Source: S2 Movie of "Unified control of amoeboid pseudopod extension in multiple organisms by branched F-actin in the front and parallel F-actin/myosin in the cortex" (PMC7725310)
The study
The author records when and where pseudopods start and stop extending in Dictyostelium under several conditions, in Dictyostelium mutants and in other cell types, to work out what controls the timing.

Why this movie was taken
It shows three Dictyostelium AX3 cells moving in buffer and expressing dominant active RapAG12V (Rap1G12V) from an inducible promoter; S1 Movie shows the same three cells in phase contrast. The cells also express Ral-GDS-GFP, a sensor for active Rap1 (Rap1-GTP), and cytosolic RFP. Single panel: each pixel is a calculated value, the GFP signal minus the scaled RFP signal, divided by mean cytosolic GFP, used as a sensitive measure of Rap1-GTP. It is shown in false colour; the colour scale is not given. Recordings of this strain are described as 1 s per frame (109 frames here). Confocal images are generally 198 nm per pixel, but it is not stated whether this file was rescaled. No clock or scale bar is described.

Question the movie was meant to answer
Where in these cells is the Rap1-GTP sensor signal found, and how does it relate over time to cell shape and protrusions?

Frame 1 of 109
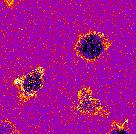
These are Dictyostelium amoebae, which normally crawl by extending actin-filled pseudopods. Rap1 is a small GTPase that exchange factors load with GTP and GAPs switch off; in other Dictyostelium work, Rap1-GTP gathers at the leading edge, where it promotes substrate adhesion and local loss of myosin II. The G12V mutation impairs GTP hydrolysis, so Rap1 should stay active where it would normally be turned off. Ral-GDS-GFP binds Rap1-GTP, and subtracting cytosolic RFP corrects for cell thickness, leaving sensor bound at the membrane. The experiment asks whether locked-on Rap1 still marks discrete protrusions or spreads over the whole cortex, and what that does to pseudopods.

The three cells already differ. The rounded one carries sensor around almost its entire rim, somewhat unevenly, with a depleted interior, as expected if active Rap1 has spread over the cortex and drawn sensor from the cytosol. The cell with two projections also has signal along much of its edge, but it is strongest in those projections; folded or closely spaced membrane there could add to this. The third cell is lobed, with a weaker, patchier rim, perhaps from lower expression or a different focal height. One frame cannot show which projections are growing.

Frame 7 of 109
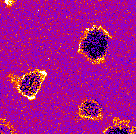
Locked-on Rap1 has not made the cortex uniform: within about six seconds, at 1 s per frame, the membrane sharpens into several active patches. The rounded cell becomes angular as it pushes out the edge facing away from its neighbours. Sensor concentrates along that advancing edge and its pointed corner, with further signal at another corner and along the opposite, slightly bulging side, while one flank stays weak. Starved wild-type Dictyostelium usually extends one pseudopod at a time, whereas polarized cells given Rap1G12V lose much of their contractile cortex and extend several in all directions (PMC7465517). This cell is therefore probably running several fronts at once, with actin assembly pushing each out.

In the second cell, the projection toward the rounded cell condenses into an intense tip, and a new bright cap appears at a third site. The opposite projection loses its signal, but phase contrast of the same cell shows it still extended and blurred, so it has left the focal plane. The third cell draws in its lobe and its weak rim looks round in this slice, yet phase contrast shows two more processes held out of focus. The sensor slice thus undercounts protrusions.

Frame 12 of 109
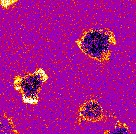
The second cell now runs three protrusions at once, and sensor gathers in all of them while the membrane between dims. Its newest cap spreads in five seconds from a small spot into a broad, advancing front, and the projection toward the rounded cell widens. The opposite projection regains intense signal within about two seconds as it comes back into the focal plane, then thickens and shortens against the cell body. Probably these fronts share a limited pool of sensor or activators, which would explain the emptying flanks.

The rounded cell redistributes its activity: the far edge it had pushed out draws back and weakens, while signal builds into a hooked lobe at one end, and the opposite corner sharpens. A third lobe bulges out and then loses signal. G12V Rap1 therefore still allows local rise and fall of signal, perhaps through actin feedback or turnover of the cell's own, unmutated Rap1.

The third cell keeps a round, weak rim in this slice, but phase contrast shows three processes around it, one of them newly grown, mostly out of focus. Its quiet appearance is therefore not a quiet cortex.

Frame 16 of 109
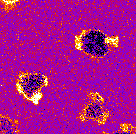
The rounded cell now runs two opposed fronts, and its active Rap1 has sorted to match. Over four seconds the hooked lobe pushes out into a stalked projection filled with sensor, while the opposite corner broadens into a bright cap. The third lobe is gone and the flanks keep only a thin rim, which fits competition between fronts for sensor, activators or actin regulators. The narrow stalk may look filled because its two membranes lie too close to resolve.

The second cell does the reverse: its projection toward the rounded cell merges into the body and leaves a moderately labelled rim. Its brightest projection briefly divides into two patches, then condenses into one intense knob with little outward gain, so strong signal does not guarantee extension.

The third cell shows three labelled lobes within about a second. Phase contrast had already shown these processes, so they mostly came down into the focal plane, perhaps onto the substrate, rather than being built that fast.

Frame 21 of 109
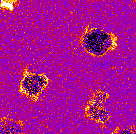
The rounded cell's fronts prove short-lived, and both are reorganised within five seconds. Its stalked projection spreads sideways into a T, then the stalk shortens as the cell body moves up behind it, leaving a labelled, slightly bulging front. The opposite cap withdraws and loses most of its sensor over the same period. One front has outlasted the other, probably with cytoplasm flowing into it while actin assembly stops in its rival; neither actin nor myosin is imaged.

In the second cell, the side facing the rounded cell re-forms a bright cap within two seconds, which then thins. The intense knob stays bright for about four seconds, then dims abruptly. Phase contrast shows that lobe still standing, rounded and blurred, when its signal goes, so sensor left, or the lobe rose out of focus, before it was drawn in. Another process rises nearly unlabelled on the far side of this cell. A cell at the edge of the field brightens meanwhile, so this is not general bleaching.

The third cell loses one lobe and becomes elongated and two-lobed, here in phase contrast as well.

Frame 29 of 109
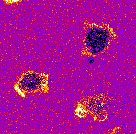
The rounded cell's fronts turn over again: within three seconds it loses the bulging cap. Its sensor reappears in a projection at the opposite end and in a new cap on a previously thin flank. The flank cap peaks and fades, and a third edge lights up. The projection dims and re-lights, yet phase contrast shows it standing throughout, so its sensor signal varies faster than its shape, partly through focus. RapG12V may make the whole cortex easily excitable, with local activation and actin assembly igniting briefly at changing sites; other work reports uniform Ras activation in such cells (PMC7465517).

The second cell draws in its lobes and becomes bipolar. One end grows a sensor-filled knob that broadens into a blunt face; the other turns from a labelled rim into an intense, straight-edged protrusion within about two seconds. Two strong fronts coexisting argues against strict winner-take-all competition.

In the third cell, one lobe brightens, then thins to a rim as a neighbouring lobe pushes out and fills with intense sensor. Its earlier weakness was therefore probably not low expression alone; local activity or focal height contributed.

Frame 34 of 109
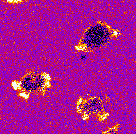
Active Rap1 now condenses from broad edges into compact foci, and one front splits. In the second cell, the straight-edged protrusion keeps sensor at both corners while the membrane between them empties, and within about four seconds the corners are separate, intense knobs. The tips gain little ground, so the split comes mainly from the middle shutting off or drawing back. Wild-type Dictyostelium also makes new pseudopods by splitting, although evenly forked splits are the minority there (PMC2668753); a delayed local inhibitor or depletion of activators at the centre could do this here. The cell's opposite face thins to a rim, then re-lights as a broad, patchy crescent.

The rounded cell becomes elongated between two fronts: its curved cap narrows into a knob and then a pointed tip, while the opposite projection brightens and extends. Signal between them fades on one flank. These two fronts persist together for about five seconds, so some labelled fronts outlast the briefest caps.

In the third cell, the sensor-filled lobe resolves into a labelled edge and a smaller lobe, as its other lobe brightens.

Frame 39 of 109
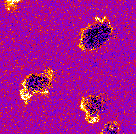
After its split, the second cell prunes its twin knobs to one. The sister farther from the third cell fades over two to three seconds and is drawn in, while the other stays bright, then lengthens to a point. Probably neighbouring fronts compete locally for sensor, activators or actin machinery, even though distant fronts can coexist. Its opposite crescent also breaks up, leaving a weaker projection at one corner and a separate patch along an adjacent side.

The rounded cell switches off both of its fronts. Signal leaves the pointed tip within a second, while phase contrast shows that tip still standing for another second or two; either Rap1-GTP fell before retraction or the tip left the slice. The other knob fades into the rim over three or four seconds. Meanwhile a small bud on a previously thin edge extends and forks, so a new front starts before the old one is fully off.

In the third cell one lobe broadens and pushes out as another loses its label. Phase contrast shows the unlabelled lobe still present but blurred, so it mostly left the focal plane.

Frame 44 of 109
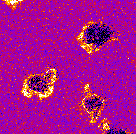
The rounded cell switches fronts again, this time onto one broad side. Its forked bud loses one branch within a second and sinks into the rim over about three, while the far corner lights up early and spreads into a wide, labelled bulge. By the end this front has two corners with sensor along the edge between them, possibly an early split. The remaining flanks stay thin in this slice, although phase contrast shows a blurred process already standing at the opposite end.

In the second cell, the weaker projection toward the rounded cell first fills with sensor and extends, then widens until a depleted interior shows inside a bright rim. Cytoplasm has probably flowed in behind the actin front, and this supports unresolved membranes as part of the earlier "filled" look. The side patch swells into an intense crescent as the pointed knob shortens and blunts, so three labelled fronts still coexist.

The third cell's lobe also hollows, then narrows and dims. A thin process with a bright tip appears at its opposite end within two seconds; phase contrast shows it sprouting at the same time, so this is growth rather than a change of focus.

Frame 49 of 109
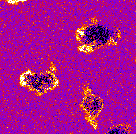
The broad front of the rounded cell now splits. Its two corners strengthen while the membrane between them empties, and by the end they are separate sensor-filled lobes. One swells outward during the process, so this is more than simple loss at the centre. The split probably again reflects local depletion or inhibition between two self-reinforcing sites. Meanwhile a labelled lobe appears at the opposite end within about two seconds and widens as its tip signal thins. Phase contrast shows that process already standing, blurred, before the split, so it entered the focal plane rather than starting now; a distant front simply coexists with the split. A small bud rises on a flank before it carries more than faint sensor.

In the second cell, the lobe toward the rounded cell loses most of its label within two seconds, but phase contrast shows part of it persisting as a blurred process, whose tip then shows weak signal. The side crescent condenses into an intense knob, sharpens to a point, then fades and flattens, while the far end pushes out a bright cap.

The third cell refills its lower lobe with sensor and lengthens it to a point, while its opposite process grows long; a third process is visible only in phase contrast.

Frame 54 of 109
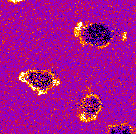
The rounded cell turns its recent splits into single survivors. Of its twin lobes, one empties within a second and is gone by the next. The sister dims to a rim, then re-lights as a compact corner, so losing most of its signal did not end that front. At the opposite end the hollow lobe divides into two labelled points. One fades by the third second, while the other moves outward as a labelled tip. Phase contrast shows a broad, blurred stalk behind this tip, so the gap in sensor is largely focal and does not by itself show renewal at the tip. The flank bud carries sensor for about three seconds and loses it while the bud is still raised in phase contrast: here signal leaves before the bump flattens.

In the second cell, the process near the old lobe fades from view but stays out of focus rather than aborting. Its broad cap thins, then condenses into a tip, and two other corners sharpen, giving three compact foci.

The third cell withdraws most of its long process and shortens its pointed lobe into a blunt, labelled cap. Sensor there outlasts elongation, showing again that active Rap1 alone does not sustain extension.

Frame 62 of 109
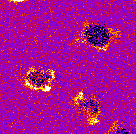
The rounded cell's sensor pattern loses both its strong fronts and briefly nearly all its polarity. The tip of its far process shortens while still labelled, then fades within about three seconds. The opposite cap outlasts it, shrinks to a bright patch, then disperses in the last second or two. Phase contrast shows the cell still angular, with a shorter, blurred process at the first site, so shape keeps more polarity than the Rap1-GTP signal does, and the weak fan-shaped signal that returns there is probably the same process re-entering focus. The second cell does not dim, so general bleaching is unlikely.

The second cell draws in two of its three tips and rounds up, yet its rim stays well labelled. Retraction can therefore proceed under active Rap1, probably through membrane tension or remaining contraction, since Rap1G12V weakens the contractile cortex (PMC7465517). Sensor then condenses at the surviving focus into an intense knob.

The third cell's blunt cap fades within a second, then relights as a narrower tip. A bright lobe then appears on its side, where phase contrast had shown a large blurred lobe throughout, so this front came into focus rather than newly forming.

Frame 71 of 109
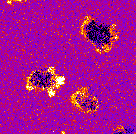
The second cell loses its single dominant focus and restarts as three neighbouring fronts. Its intense knob fades into the labelled rim within three seconds. Within another second or two, foci appear on the side facing the other two cells, joined by a third near the lost knob. All three push out, in phase contrast as well; the middle one swells into the brightest and furthest-reaching protrusion, while the one nearest the rounded cell weakens in the last second. Starting so close together suggests that any local inhibition left by the old front is brief, and the unequal growth fits later competition for sensor or actin regulators.

The rounded cell recovers from its near loss of signal polarity. Its weak side projections fade from the slice, then one corner brightens and spreads into a cap, the lower patch extends and blunts, and the fan site re-lights as a ragged front. Three moderate fronts make it roughly triangular.

The third cell withdraws its lower tip as sensor fades there, while its other lobe hollows and merges into a compact oval body, leaving that end the better labelled.

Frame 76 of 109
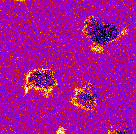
The second cell reverses its Rap1-GTP polarity, abandoning the protrusion that seemed to be winning. Its brightest front hollows, and over one to two seconds its signal shifts to one side and fades. Phase contrast shows this lobe outlasting its intense signal by about a second before it flattens to an angular edge. The neighbour nearest the rounded cell sinks into the rim. The lower one also loses its label, but phase contrast shows it still extended and blurred, so it mainly left focus. As they go, a labelled patch at the opposite corner brightens and pushes out an intense pointed process within about two seconds, then thins while its adjacent side stays strongly marked. Brightness and reach did not predict survival; regulators released from the old fronts may have helped the far one grow.

In the rounded cell, three fronts persist for five seconds but mature differently. One corner swells into a lobe and the ragged front advances; the dark interior then enters both, probably as cytoplasm follows actin-driven extension. The lower front dims, then re-lights as a compact cap.

The third cell extends a process that brightens and then loses its label within four seconds, while phase contrast shows it still standing.

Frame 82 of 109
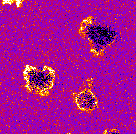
The rounded cell resolves its three fronts into two by abandoning the ragged one. Sensor at that tip fades over about three seconds; phase contrast shows the process reaching farthest while its signal is already weak, then drawing back, leaving a tapered, almost bare end. Its opposite lobe first dims, then re-lights and pushes outward, while the lower cap hollows, lengthens and regains signal at its tip. Both survivors thus pause and renew, as if local Rap1-GTP and actin feedback can restart within an existing front.

The second cell pulls in its pointed process, which shortens within two seconds and broadens into a labelled corner. As it does, a corner on the side facing the rounded cell lights up and swells, followed by another across the adjoining edge. The membrane between these two stays weak and becomes notched, probably because actin assembly is confined to the flanking fronts.

The third cell's body rounds up in the slice, and its process refills with sensor for about three seconds, then dims. Phase contrast shows this process long and continuous over the interval, coming into focus as it brightens; it dims as it begins to narrow and shorten.

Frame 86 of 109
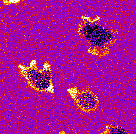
The second cell breaks its two corner fronts into four compact ones. Its corner away from the rounded cell first intensifies, then splits within about two seconds into two foci that push out as pointed processes, so this split adds reach. The corner nearer the rounded cell narrows into a knob, and a new focus on the side facing the third cell becomes a sharp process while the flank between them thins. Local self-reinforcement with short-range inhibition or depletion could space these fronts.

The rounded cell's lobe spreads sideways into two horns, and the concave membrane between them stays labelled. Phase contrast shows a continuous sheet between the horns, so this is better read as one broad edge than as a dividing front. The lower cap widens and hollows, and the nearly bare tapered end regains weak signal.

The third cell withdraws its long process while a small spur lengthens toward the second cell. Sensor in the spur is modest at first and becomes intense only after most of the extension, so peak Rap1-GTP signal need not precede growth, though focus may contribute.

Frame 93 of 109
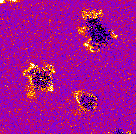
The rounded cell turns its two-horned lobe into one broad advancing front. The horns move outward together with labelled membrane between them, and the sensor-depleted body follows through a narrow neck. Edge signal is strongest around the middle of the interval and is already falling as the front slows to a stop. The opposite cap first hollows, then loses sensor along one side, leaving a compact corner. Buds light up on both flanks over the last two or three seconds, so a strong front does not silence the remaining cortex.

In the second cell, one of four foci condenses into an intense knob while its neighbours flatten, consistent with local competition. It then opens into a labelled ring, from cytoplasm inflow or a cup-shaped fold, and merges with the adjacent front. A process meanwhile grows at a formerly quiet corner: it is faint in the sensor slice but sizeable and blurred in phase contrast, so weak signal there partly reflects focus.

The third cell's spur swells into a knob, then dims and draws back within about four seconds. A lower process shows sensor only briefly, but phase contrast shows that it persists out of focus. Intense sensor in the spur comes late and does not prevent retraction.

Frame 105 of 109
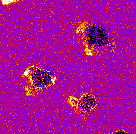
The rounded cell abandons its broad front and turns to a flank. Sensor falls to background along the edge within about four seconds while phase contrast shows the front still at its furthest reach; the cell holds it a second or two more, then draws it in over about six seconds. Here Rap1-GTP signal leaves before retraction, so actin assembly probably stops first, unlike earlier fronts that shortened while labelled. Both flank buds extend; one aborts, while the other grows into a labelled lobe, then shortens. A new intense knob then rises near the old lower cap site.

The second cell prunes four fronts to two: both corners on one side flatten as the opposite pair brightens. One of that pair extends into a long process labelled mainly near its tip, then shortens. The cleared side regains a cap within about four seconds, consistent with brief inhibition or depletion.

The third cell's rim looks round and evenly labelled in the slice, but phase contrast shows blurred processes on one side throughout. Sensor then appears as a patch apparently detached from the body as one of them re-enters focus; it intensifies, then hollows into a lobe joined to the cell.

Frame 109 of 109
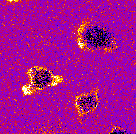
The second cell runs three fronts at once, then begins dropping one. The cap facing the other two cells grows within three seconds into a long, sensor-filled projection, dimming in the last second while still extended. In phase contrast this projection is only a thin, faint fringe, so its filled look may partly be two membranes too close to resolve. Meanwhile the lower opposite corner brightens and pushes out as an intense knob, as its upper neighbour dims and sinks into the rim. This again fits local competition alongside a distant front that persists.

The rounded cell loses its new knob in about a second. Sensor then forms a continuous band along the adjacent side and strengthens at one corner, so activity probably relocates to nearby cortex, though focus may exaggerate the switch.

The third cell absorbs its lobe into a broader body and sends out a slender, weakly labelled process elsewhere, which phase contrast also shows.

To the end, then, Rap1-GTP signal favours protrusions but neither guarantees nor times their extension. Locked-on Rap1 leaves much of the cortex able to start fronts, while something else, probably actin feedback and local inhibition, still stops them.

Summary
Rap1 is a GTPase switch that normally marks the front of the cell, where it promotes adhesion and loss of myosin. G12V should keep it on. At the start, sensor lined most of the rounded cell's rim and was strongest in the second cell's projections. From about 6 s, all three cells concentrated it in changing patches, often two to four per cell, mostly on protrusions. Labelled fronts arose, split, hollowed as cytoplasm probably followed, and faded within seconds. The second cell's straight-edged front split by about 33 s, and the rounded cell's broad front by 48 s. The rounded cell nearly lost signal polarity around 61 s, though not its angular shape, and regained three fronts by 70 s. The second cell reversed its signal polarity by 75 s and carried four foci at 85 s. At 108 s it still had three protrusions. Phase contrast of the same cells shows that many sudden gains and losses of label, especially in the third cell, are processes entering or leaving the focal plane. Probably, locked-on Rap1 makes much of the cortex able to start fronts, while actin turnover, local inhibition or limited components stop them. None of these was imaged.

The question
The movie answers partly. Location is clear: sensor lies at the cell edge, around a depleted interior, and is strongest in protruding lobes, corners and tips, with a weaker, uneven rim elsewhere (frames 1, 29, 49, 82, 109). Timing is looser. In the rounded and second cells, edge signal correlates best with outward motion of the phase-contrast outline one to three seconds earlier (correlations about 0.3 and 0.2), and with slight inward motion several seconds later. Signal thus tends to follow extension rather than lead it, although a process entering the slice late would look similar; the third cell shows no clear relation. Single events agree: signal can become intense after most growth (82–87), persist while a front stalls or shortens (12–16, 54–62), or leave before retraction (the flank bud at 48–53; the broad front at 93–105, where it reached background while the front was fully extended). Signal accompanies protrusion without fixing its start or stop. The single focal plane, unresolved membranes in thin processes and the lack of a control cell limit cause-and-effect claims.

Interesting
1. Many fronts yield little travel: over 108 s the rounded and second cells end about a third of a diameter from where they began (frames 1, 109). Competing pseudopods may cancel one another. This fits the loss of the polarity axis reported for starved Rap1G12V cells (PMC7877599). The small displacement is fairly certain, the cause is not. Track uninduced and induced cells and compare displacement with the number of simultaneous fronts, counted in phase contrast as well.

2. Some fronts dim, then re-light in place (49–54, 76–82 in the rounded cell). A fading front may keep a local memory, such as remaining actin or regulators, that lowers the threshold for restarting; starved Rap1G12V cells do keep a normal short-term memory of pseudopod position (PMC7877599). Confidence is low to moderate, because other re-lighting here, such as the second cell's at 7–12, was a change of focus. Fast volumetric imaging of sensor with an F-actin reporter, with and without low-dose latrunculin, would test this.

3. Fronts divide in different ways: the centre empties with little tip advance (29–34), or tips gain reach (82–86), whereas two horns that keep labelled membrane between them advance as one edge (86–93). Signal loss at the centre may decide whether a split completes. Confidence is low to moderate with so few events. Score many splits, then illuminate the centre with an optogenetic Rap1 activator or inhibitor.

